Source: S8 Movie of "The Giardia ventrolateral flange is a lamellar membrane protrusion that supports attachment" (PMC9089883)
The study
The authors study the ventrolateral flange, a thin sheet-like membrane protrusion around the lower edge of the trophozoite of the parasite Giardia lamblia. They identify a protein located there, Flangin, and test what the flange does in the cell.

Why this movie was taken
It belongs to the live imaging of contacts between the cell and the cover glass. One living trophozoite is filmed during attachment. The imaging appears to be two-colour TIRF, which detects signal only within about 60–200 nm of the glass, so a dark area may simply be out of range. Green should be Flangin-mNeonGreen (the flange marker) and red CellMask Deep Red (plasma membrane); the caption does not restate method, colours or treatment, and no knockdown is mentioned. Single panel. The printed clock runs from 49.2 s to 94.8 s, 25 frames, about 1.9 s apart on average. The printed scale bar seems to read 8 µm but is hard to read.

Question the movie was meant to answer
Do the position, shape or extent of the flange signal near the glass change over time, and if so where and how?

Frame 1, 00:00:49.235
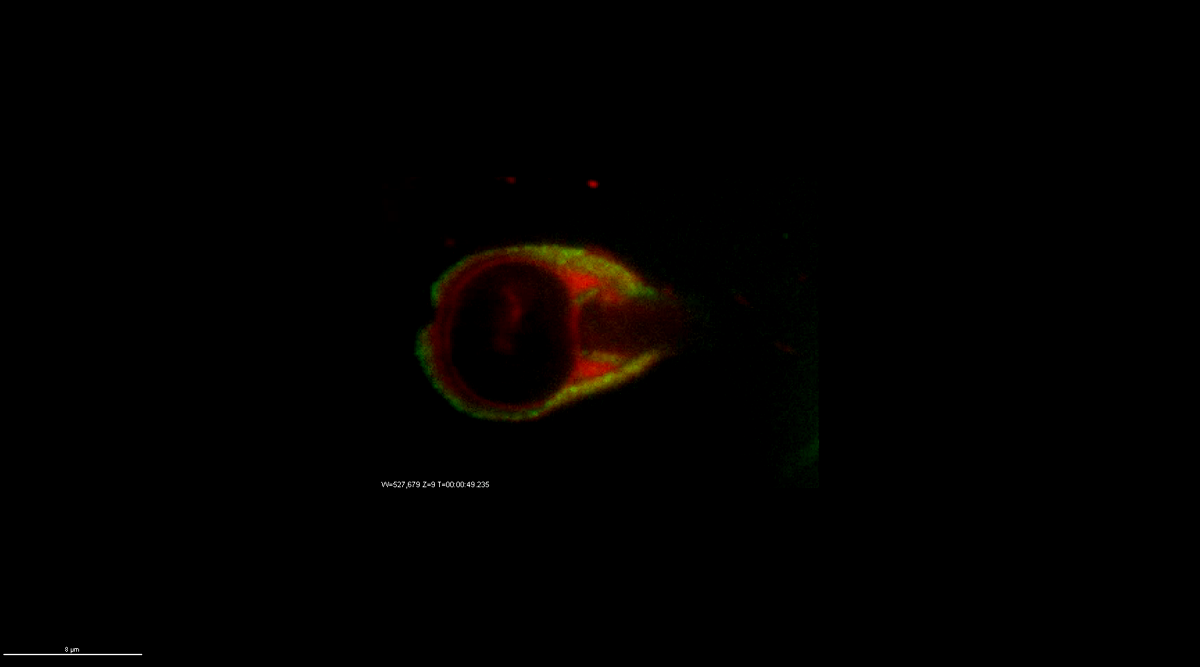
A *Giardia* trophozoite grips a surface with its ventral disc, a domed spiral of microtubules whose rim, the lateral crest, seals against the substrate. From other work, the disc is thought to hold by suction or by a clutching change in its shape, while the ventral flagella beat in the groove behind it. The flange surrounds this apparatus as a thin sheet of membrane supported by Flangin. Whether it lies passively on the glass or shifts its contacts is what this movie can test.

The cell already appears attached. CellMask traces a closed ring at the disc rim around a dark chamber, as expected if the dome rises out of TIRF range, with a faint central patch that is probably the bare area touching down. Membrane is brightest in two wedges behind the disc, probably the lateral shields pressed near the glass, and dim along the ventral groove; the tail fades out, presumably lifted.

Flangin borders almost the whole cell but unequally: narrow around the anterior, broader along the rear flanks, and widest on one of them. It is interrupted at the anterior margin, where the flange is either notched or raised out of range. Short Flangin-positive strips beside the groove are harder to assign.

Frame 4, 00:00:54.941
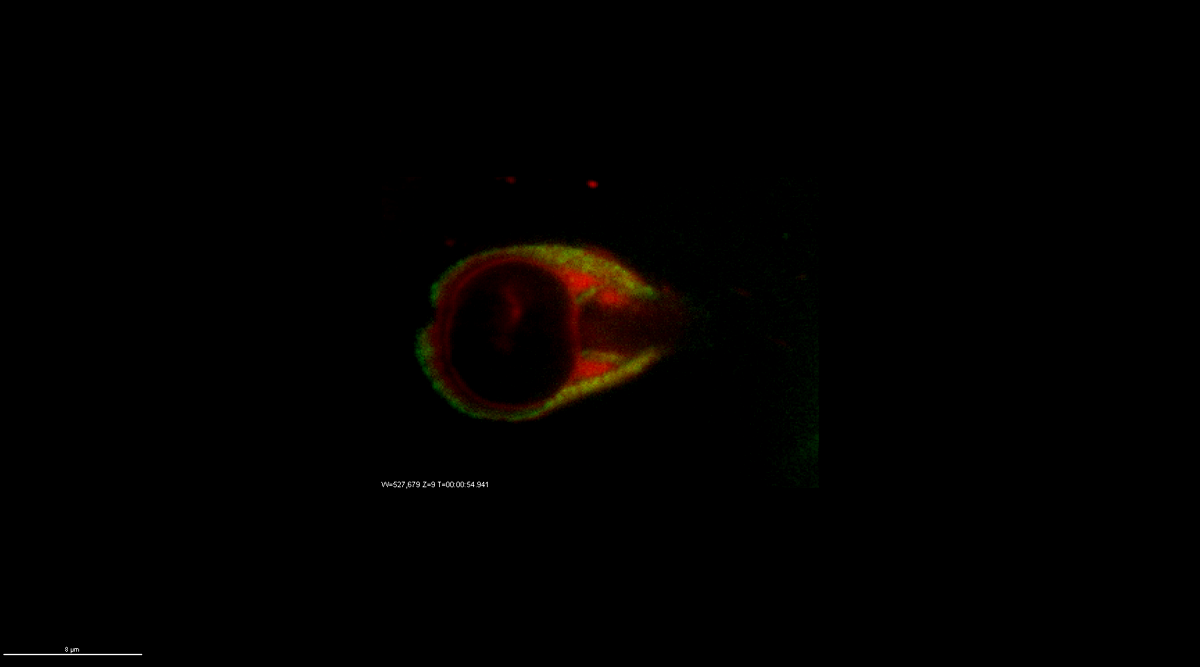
The disc keeps its grip while a small part of the cell body beside it settles closer to the glass. Just behind the lateral shield on the broad-flange side, next to the groove, a CellMask patch that was dim and diffuse becomes compact and clearly brighter by about 53 s, and brighter still at 54.9 s. The opposite shield stays steady, so this is local rather than a tilt of the whole cell or a change in illumination. Probably the ventral membrane there is being pressed down into TIRF range by the cell body flexing. Membrane folding or dye gathering in that spot could look the same.

Flagella are also touching down. Several micrometres behind the tail, two very faint CellMask streaks and a smaller spot lie near the glass, almost vanish at 53.0 s and return at 54.9 s slightly shifted. They are probably stretches of trailing flagella, caudal or posterolateral, dipping in and out of range.

The flange does not follow in any obvious way: Flangin keeps its extent along both flanks, and the anterior gap persists. The disc rim also stays in place. Over these six seconds, then, the membrane inside the flange changes its contact more than the flange does, which suggests the two can move somewhat independently.

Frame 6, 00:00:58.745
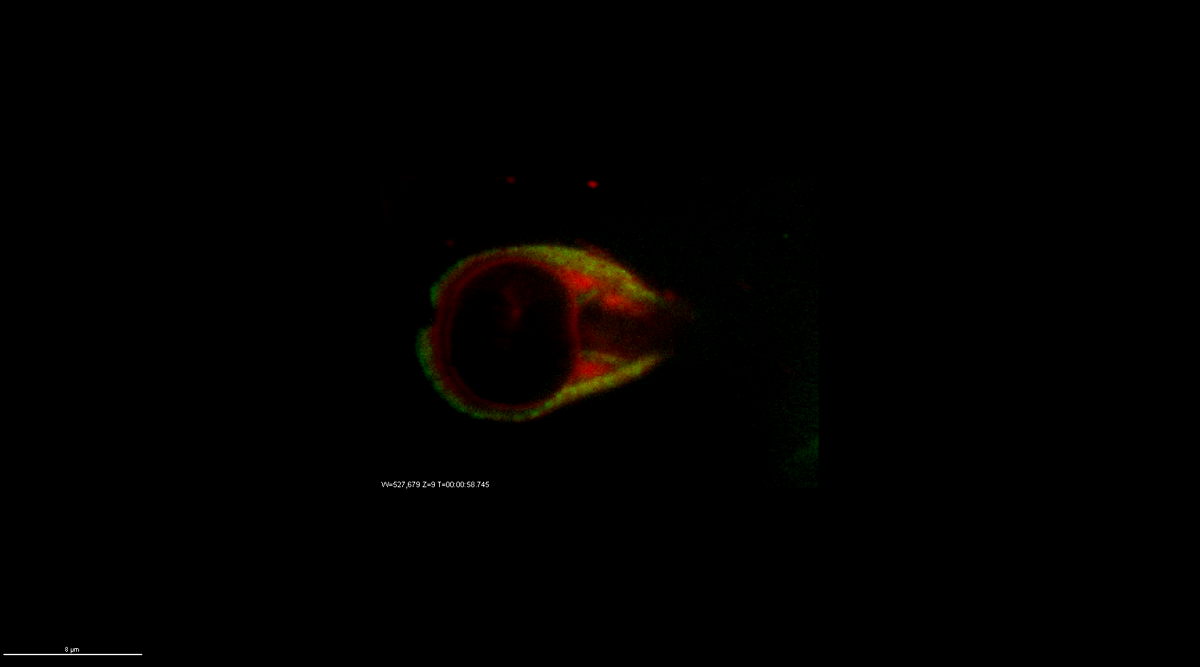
The membrane contact beside the groove is spreading rearward while the disc stays in place. The CellMask patch on the broad-flange side lengthens along the inner edge of the flange by 56.8 s and remains elongated at 58.7 s, so more of the ventral membrane there is probably lying close to the glass. The small CellMask spot just beyond the rear tip of that flange, present since the start, brightens at 56.8 s. It could be body membrane coming down or the base of a posterolateral flagellum, which in *Giardia* emerges in this region.

Behind the tail, the two flagellar streaks stay near the glass but change angle, and one swings outward by about a micrometre between 56.8 and 58.7 s, so at least these flagella are moving while the cell holds on. Membrane near the tail brightens briefly at 56.8 s and then fades, suggesting a short dip of the rear body. By 58.7 s the bare-area patch has dimmed; it may have lifted slightly, although CellMask looks weaker elsewhere too.

Flangin still borders both flanks and the anterior gap persists. On the broad flank, the CellMask fringe outside Flangin has been there from the first frame, so it marks membrane beyond the Flangin zone rather than a retraction of the flange.

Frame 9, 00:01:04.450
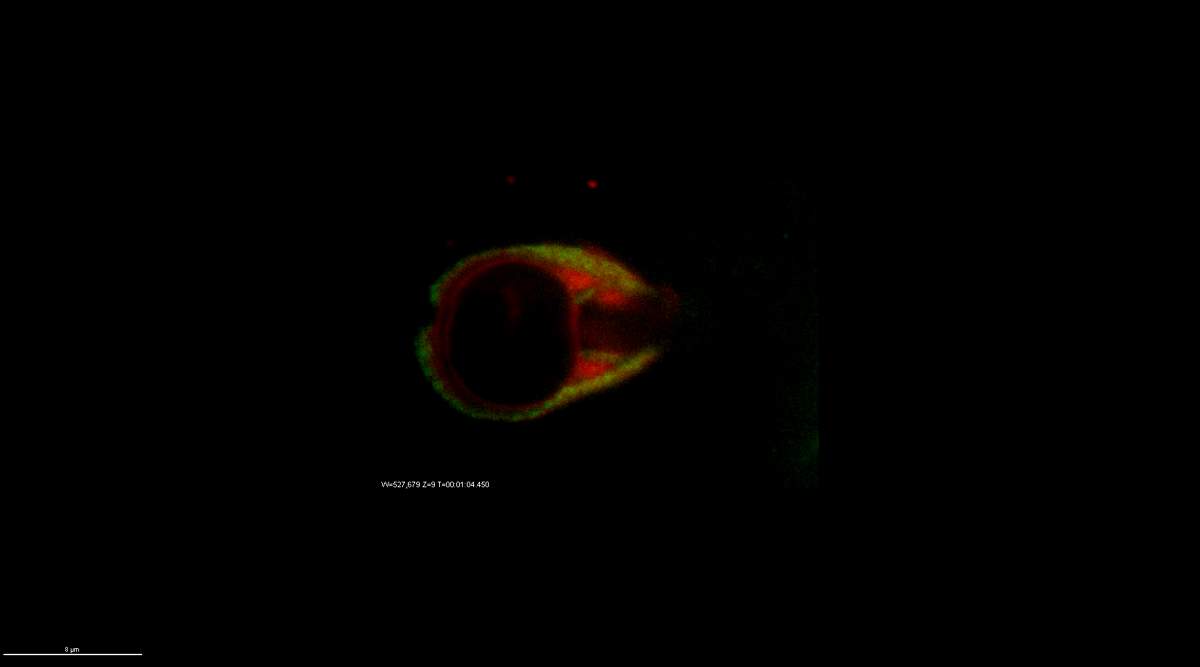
The membrane behind the disc keeps making and losing contact while the disc and flange hold their place. The CellMask patch beside the groove fades into a diffuse smear at 60.6 s, then returns as a compact patch by 62.5 s and remains at 64.5 s. The rearward spread I described was therefore not lasting. This reversal favours repeated pressing and lifting of flexible body membrane over permanent dye accumulation. The bare area does the opposite, brightening at 60.6 s and then dimming; the cell body may be rocking slightly over the fixed disc, but one exchange cannot establish that.

Farther back, the small spot beyond the broad flange gives way to a wider, faint rounded patch from 62.5 s, probably rear body membrane settling nearer the glass. The trailing flagella leave range meanwhile: one streak remains at 60.6 s, barely a trace at 62.5 s, and almost none at 64.5 s. They have probably lifted off, since debris on the glass fades far less over the same seconds.

Flangin still covers both flanks and leaves the anterior gap. On the broad flank, Flangin keeps the width of about 1.2 µm it had at the start, so the sheet there is holding still.

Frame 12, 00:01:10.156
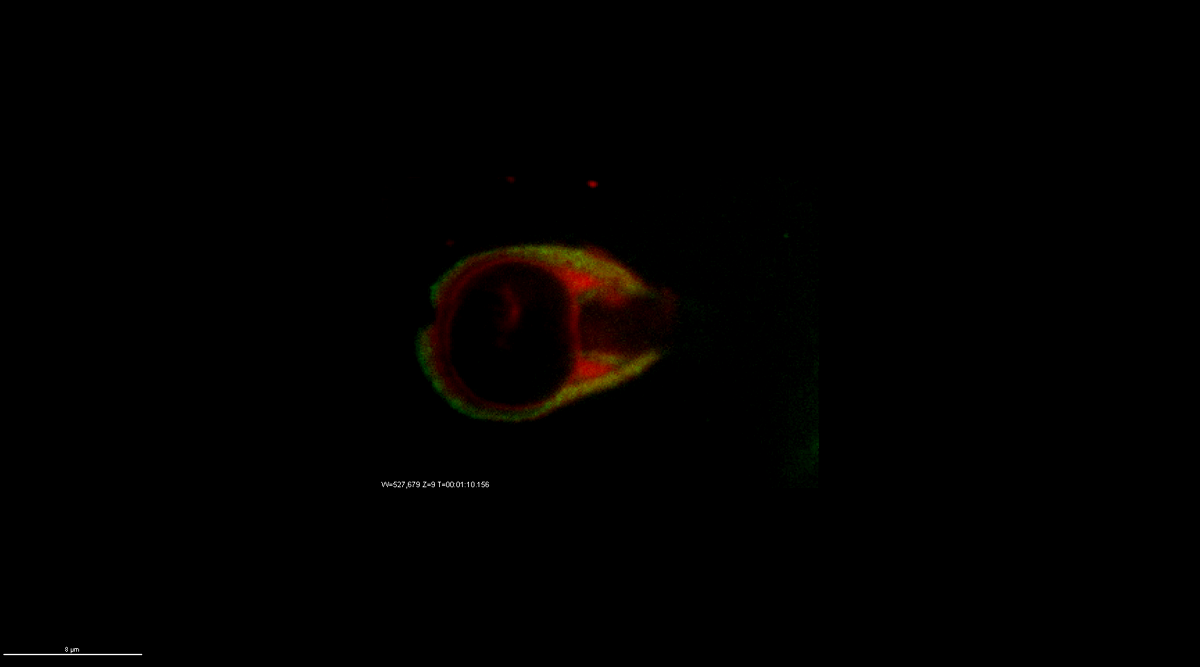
The trophozoite presses more of its bare area, the microtubule-free centre of the disc, toward the glass while the disc rim stays sealed. CellMask there strengthens from 66.4 s into a curved band, still bright at 70.2 s with a fainter spot beside it. In other *Giardia* TIRF work, bare-area contact follows the rim seal and lateral-shield contact [PMC3150270], so this cell is probably still firmly attached.

Behind the broad-flange shield, the groove-side patch fades at 66.4 s, partly returns at 68.3 s and is diffuse again by 70.2 s. Because the bare area stays bright through that return, the simple rocking I suggested is weakened; separate flexing of the two regions fits better. Beyond the flange tip, CellMask alternates between a compact spot and a faint rounded patch, as shifting rear membrane or a flagellar base might.

Flangin keeps both flanks and the anterior gap. CellMask still fringes the broad flank's outer edge toward the rear, as it has since the start, probably because membrane outside the Flangin zone also lies near the glass.

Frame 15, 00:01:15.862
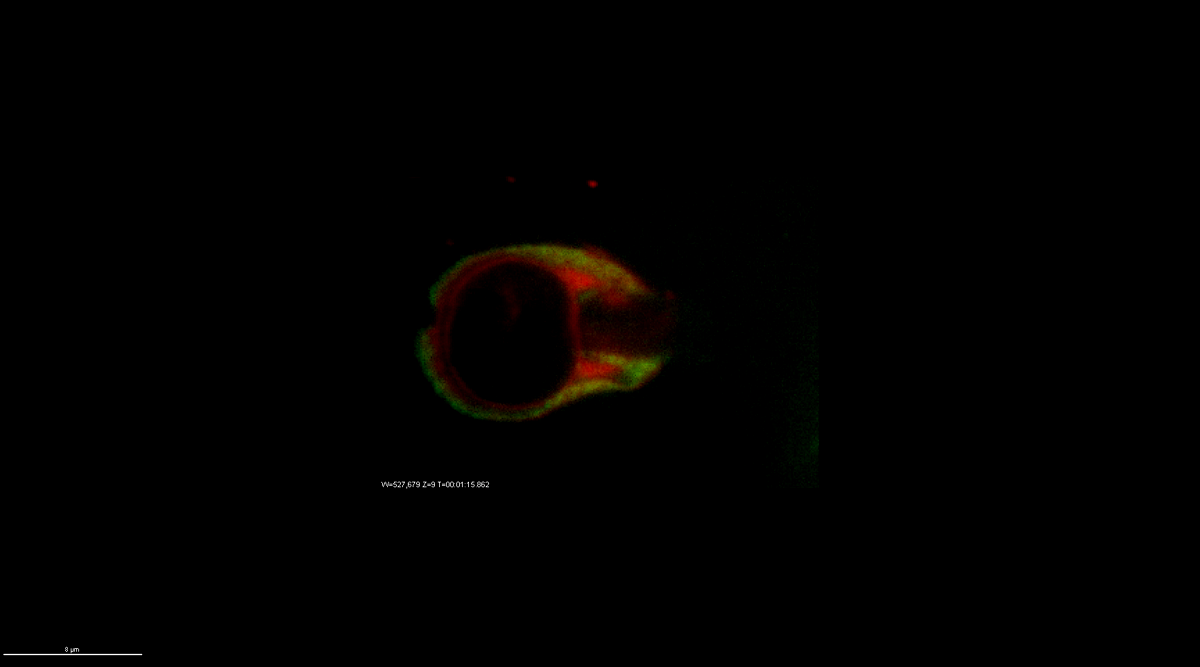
The flange now changes shape for the first time in this movie: its rear tip spreads outward. On the narrower flank, the rear flange is still a straight tapering strip at 72.1 s. By 74.0 s the edge near the tip has moved about 0.6 µm away from the cell and Flangin fills a broad patch there, while the edge farther forward, alongside the lateral shield, has stayed where it was. That difference makes the outline look notched, although nothing has been drawn in. The Flangin strip beside the groove joins the patch.

By 75.9 s the opening has extended a little farther forward. A CellMask-poor pocket sits where the spread tip meets the unopened strip, probably a lifted fold between them. A spread of half a micrometre within two seconds, in membrane as well as Flangin, suggests an existing sheet unfolding or dropping onto the glass rather than a new protrusion being built, though rapid extension is not excluded. No flagellum is in view there, so what triggered it is unknown.

The disc rim, opposite flange and anterior gap hold, so the cell is not letting go. The bare area dims at 72.1 s, before the flange opens, so its stronger contact was temporary.

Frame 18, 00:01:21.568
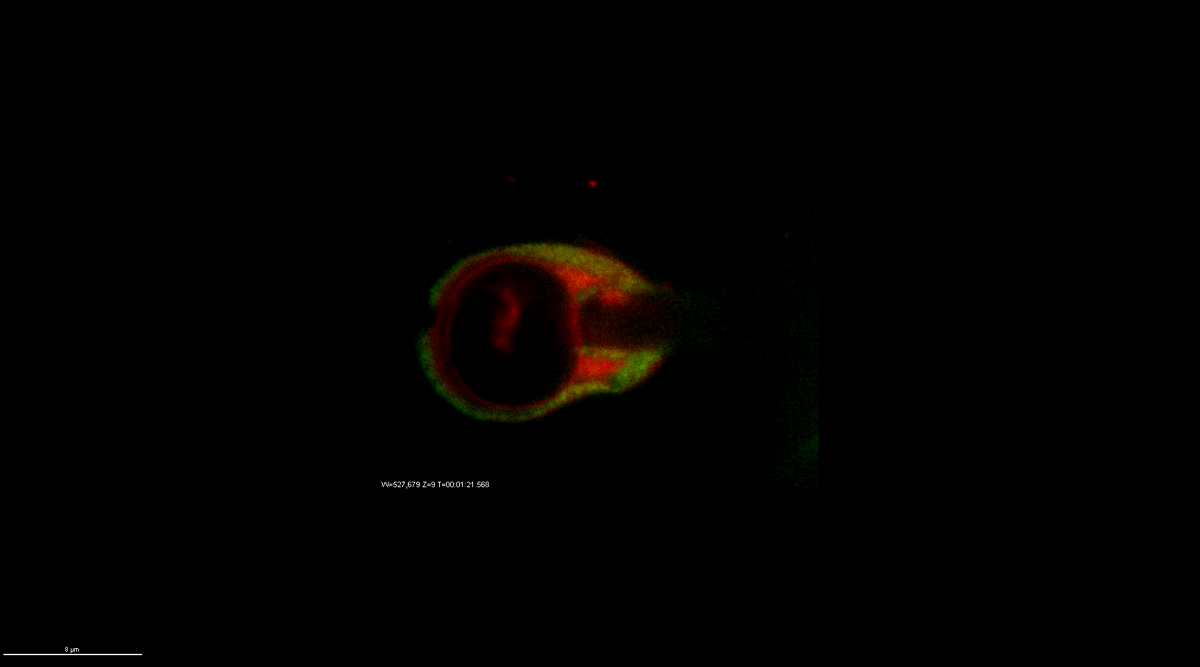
The trophozoite now presses its ventral side closer to the glass at several places, while the opened flange tip holds its new shape. CellMask in the bare area is faint at 77.8 s, begins to lengthen at 79.7 s, then strengthens sharply by 81.6 s into a winding band across much of the disc chamber, its most extensive contact so far. The rear of the disc rim, both shields and the groove-side patch on the broad-flange side brighten with it, and Flangin rises around most of the cell. Since debris on the glass barely brightens, the whole ventral surface is probably being drawn or pushed down; a small change in excitation may add to this, but cannot create the band's new extent.

On the narrower flank, Flangin-positive contact has grown from about 8 µm² before the tip opened to 10 µm² or more. The fold-like pocket has crept forward by roughly a micrometre since 74.0 s, and the strip beside the groove has brightened. The flange is therefore still opening slowly from the tip toward the disc, rather than flicking. Alongside the shield, the unopened strip keeps its position and its width of about 0.75 µm. The anterior gap is unchanged.

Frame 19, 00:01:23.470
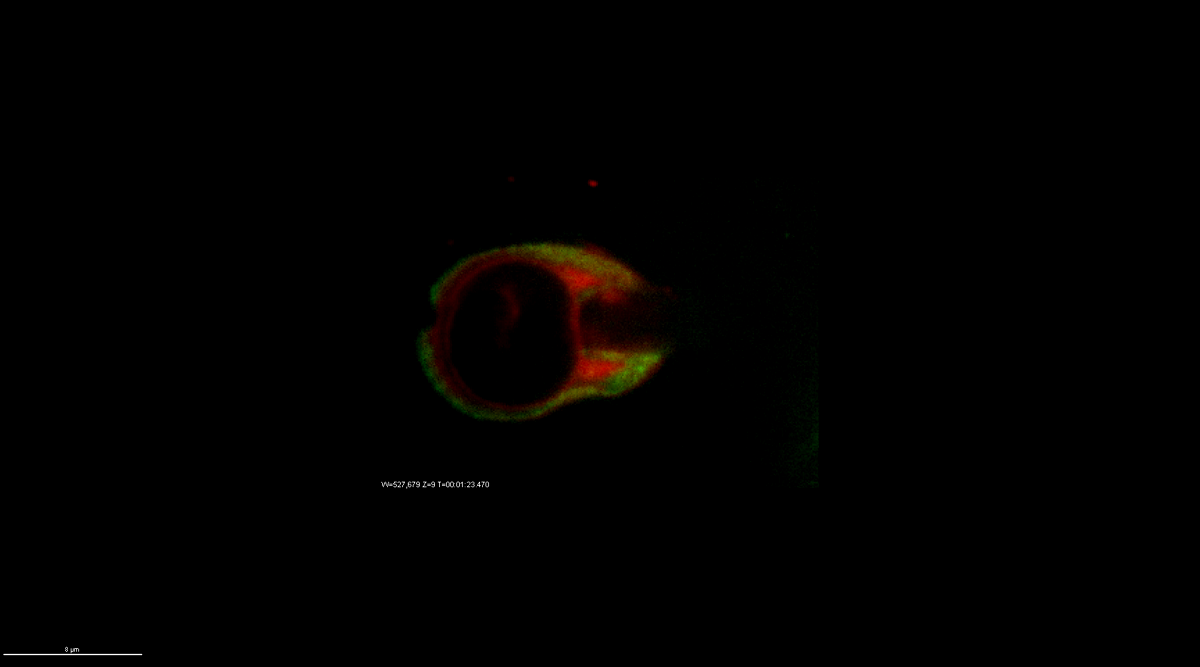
The body membrane inside the sealed rim lifts again within two seconds, so the extensive contact at 81.6 s was a brief press. CellMask in the bare area falls to a faint curved trace, and the groove-side patch on the broad-flange side becomes diffuse at the same time. Their shared rise and fall supports a common movement of the cell body here, although the two moved separately earlier. CellMask is also somewhat dimmer elsewhere, but the rim and shields lose much less than the bare area, so a global drop cannot explain it all.

The opened flange does not lift with them. On the narrower flank it advances instead: the outer edge just ahead of the spread tip moves outward by about 0.2 to 0.3 µm, so the step in the outline softens and shifts toward the disc as more of the sheet comes onto the glass. On the broad flank, Flangin drops almost out of range at the rear tip, probably by lifting, so the two rear flanks change contact in opposite ways. The anterior gap and disc rim hold, so the cell keeps its grip.

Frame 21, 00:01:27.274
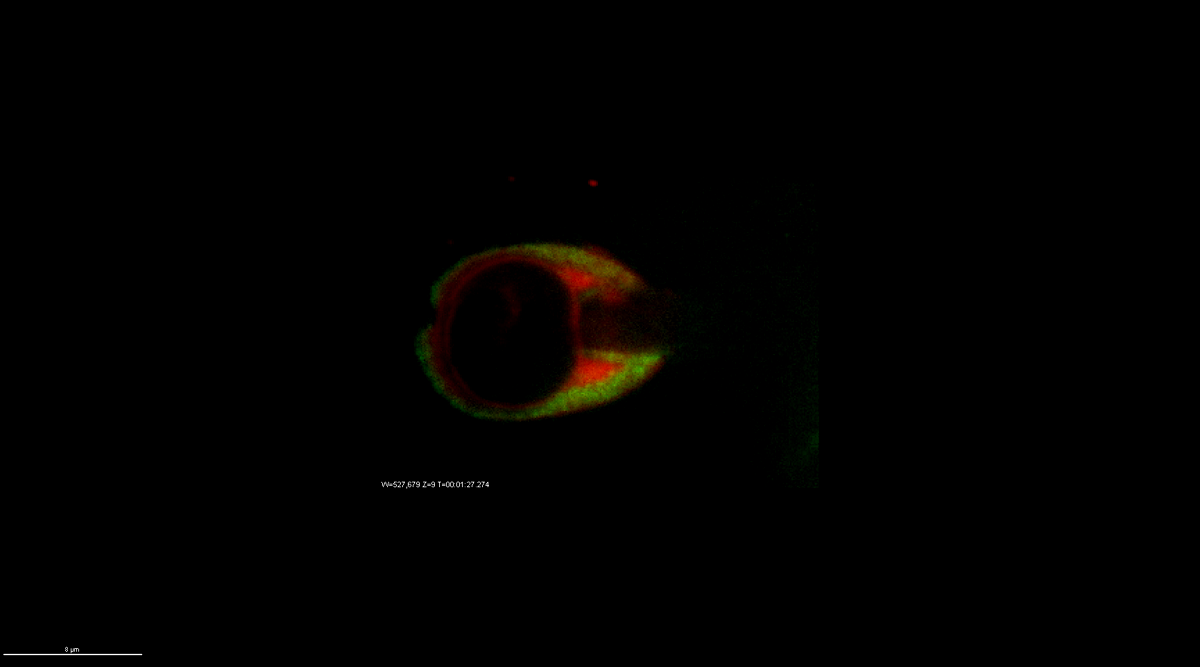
The rest of the narrower flank's flange opens in one step, completing a spread that began at its rear tip. Between 83.5 and 85.4 s the edge alongside the lateral shield, which had kept its place until then, moves outward by 0.5 to 0.8 µm, and Flangin fills a broad, smoothly curved sheet from the disc's rear shoulder to the tip. This shape still holds at 87.3 s. CellMask fringes the same new edge, so membrane itself has come onto the glass; Flangin has not simply redistributed within it. The neighbouring shield's contact also brightens and widens toward the flange, suggesting that this flank is pressed down.

The sheet has nearly doubled in width, from about 0.75 to 1.2-1.5 µm, and now roughly matches the opposite flank. After some eleven seconds of slow advance from the tip, the sudden finish fits a folded or raised margin unfolding and dropping into TIRF range, more than steady building of new membrane. Elastic release, body movement or a flagellum could drive it. The edge shift at 83.5 s was probably the start of this step.

The bare area fades further by 87.3 s, and the opposite flange's rear tip stays out of range, but the disc rim and anterior gap hold, so flange reshaping again occurs without detachment.

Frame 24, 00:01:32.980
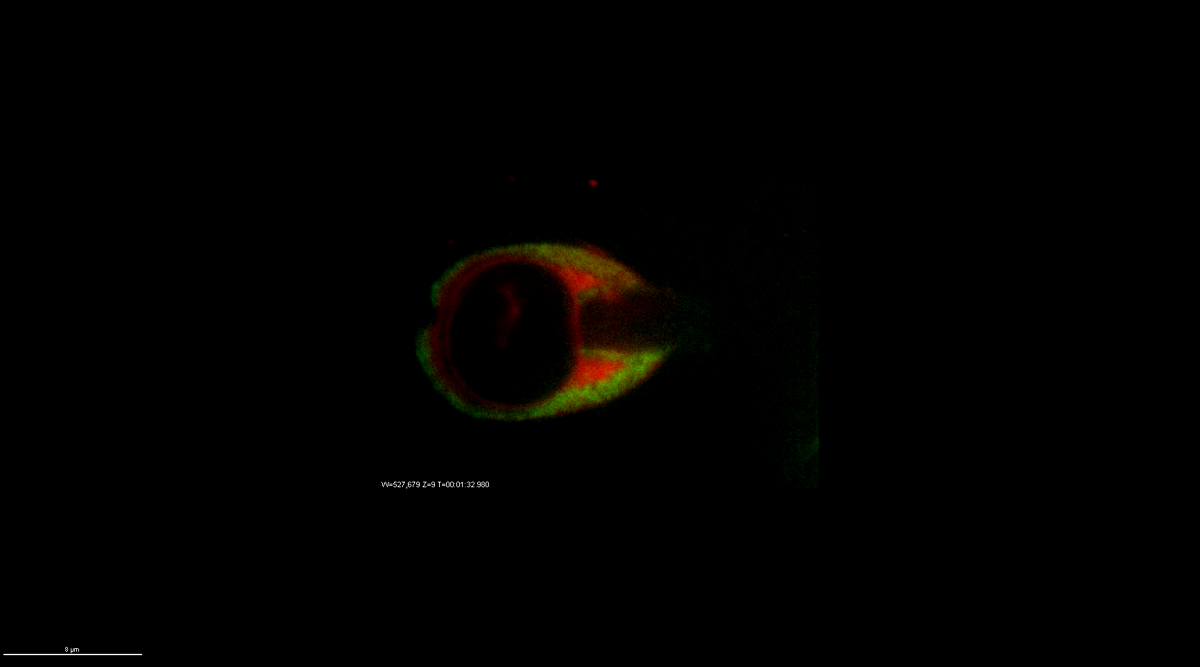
The newly opened flange stays open while the trophozoite slowly presses its bare area back toward the glass. On the flank that spread, Flangin still fills the broad, smoothly curved sheet with CellMask along its edge, now more than seven seconds after it opened. The flange is therefore probably resting in a stable shape rather than partway through a flick.

Inside the sealed rim, CellMask in the bare area strengthens from 89.2 to 91.1 s and holds at 93.0 s as a curved band with a fainter extension. This rise is slower and smaller than the earlier brief press. The groove-side patch on the broad-flange side stays diffuse and the flange does not move with it, so bare-area contact can change without either; their shared movement earlier was only occasional.

The very faint haze in the Flangin channel behind the flange tips, present on and off since the start, is a little stronger at 93.0 s, possibly the tail dipping closer, but it is too weak to assign. The disc rim, opposite flange and anterior gap hold.

